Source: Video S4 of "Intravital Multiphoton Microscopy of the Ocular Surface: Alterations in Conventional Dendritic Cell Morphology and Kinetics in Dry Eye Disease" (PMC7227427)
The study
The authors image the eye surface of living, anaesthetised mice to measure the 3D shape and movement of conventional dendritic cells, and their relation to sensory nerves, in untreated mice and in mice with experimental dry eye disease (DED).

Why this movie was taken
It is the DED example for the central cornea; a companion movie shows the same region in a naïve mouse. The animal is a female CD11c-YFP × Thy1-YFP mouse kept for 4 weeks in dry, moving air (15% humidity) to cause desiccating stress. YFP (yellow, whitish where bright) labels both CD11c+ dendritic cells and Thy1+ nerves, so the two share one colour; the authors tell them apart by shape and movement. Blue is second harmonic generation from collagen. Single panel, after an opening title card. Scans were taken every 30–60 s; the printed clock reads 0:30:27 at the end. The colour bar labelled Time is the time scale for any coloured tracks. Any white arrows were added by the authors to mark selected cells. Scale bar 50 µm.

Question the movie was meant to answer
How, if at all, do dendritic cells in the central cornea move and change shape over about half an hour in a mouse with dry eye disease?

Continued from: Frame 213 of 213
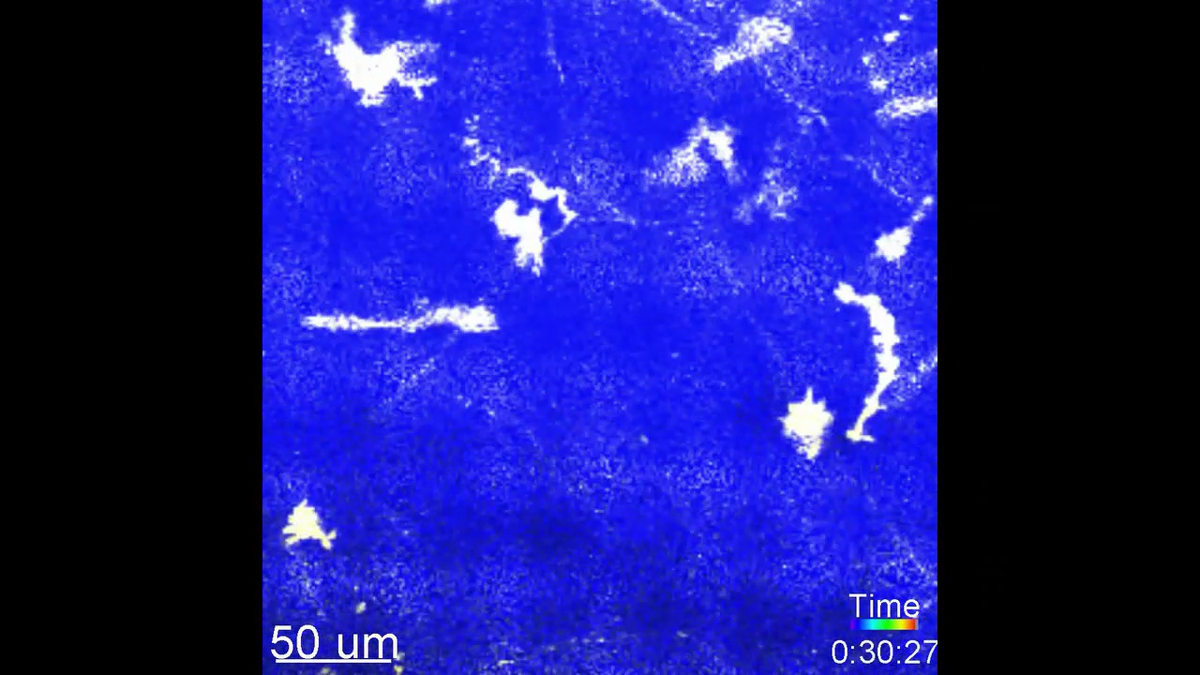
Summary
Dendritic cells survey the cornea by extending and withdrawing processes, probably using actin growth at tips and actomyosin contraction elsewhere. From 0:00 to 30:27 nearly all clear cells here reshaped, often within 37 seconds. The lower-left cell alternated between spiky and compact forms, and the third marked cell went from an arc (8:06) to an angular body with thin branches (19:16) to an open ring (30:27).

Travel was slower and unequal. The elongated cell first stretched its thin end by about 20 µm with its thick end still (0:00–8:06); then both ends moved about 35 µm the same way at nearly constant length, thin end leading, so it crawled. The lower-right marked cell wandered: about 15 µm out by 13:04, about 20 µm back by 24:51, then about 15 µm toward the long right-hand cell, ending about 15 µm from its start. The third cell's bulk shifted perhaps 15 µm, partly by redistribution. The upper-left and long right-hand cells stayed in place. Probable axons kept fixed paths throughout and only flickered in visibility. Several cells overlap them, but nerve contact was never established.

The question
Yes: dendritic cells in this dry-eye central cornea both change shape and move, but unequally. Frames 123, 136, 168 and 213 show the elongated cell's steady crawl, roughly 1.6 µm/min, and frames 91, 143, 191 and 213 the lower-right cell's path out, back and onward. Small stationary flecks mostly stayed within about 5 µm, or up to 12 µm near the lower edge, so drift cannot explain either. Frames 113–118 show a process withdrawn within a minute, while the third cell's branches (frames 156–213) last many minutes.

The companion naïve field of the same size holds two dendritic cells; over a similar half hour both reshape and shift only about 12 µm at most relative to a stationary fleck. In the lacrimal gland, desiccating stress likewise raises dendritic-cell speed (PMC7434984). This fits greater motility in dry eye, but one field per condition cannot prove it, and depth changes alter some outlines.

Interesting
1. The elongated cell travels with its thin end ahead and its bulk behind, nearly straight (frames 123–213). The visible axons cross its path obliquely rather than run along it, so a visible nerve is an unlikely track; collagen or an unseen nerve remains possible. Direction is fairly certain; guidance is a guess. Separate nerve and dendritic-cell reporters, with resolved collagen fibres, would test it.

2. Crawling and anchored cells share one field: the elongated cell moves while the upper-left and long right-hand cells remodel in place. They could be different subsets, activation states or depths. The difference is clear here, its cause unknown. Track cells in 3D, then stain the same cells for MHC II, CCR7 and subset markers.

3. The third marked cell forms a ring that opens and recloses (frames 181–213), and in this flat view it lies where several probable axons meet throughout the movie. It might surround a nerve or epithelial structure, or simply have two arms overlapping. I am moderately sure of the ring and unsure of its function. Two-colour volumetric imaging, then electron microscopy of the same cell, would show what lies inside.

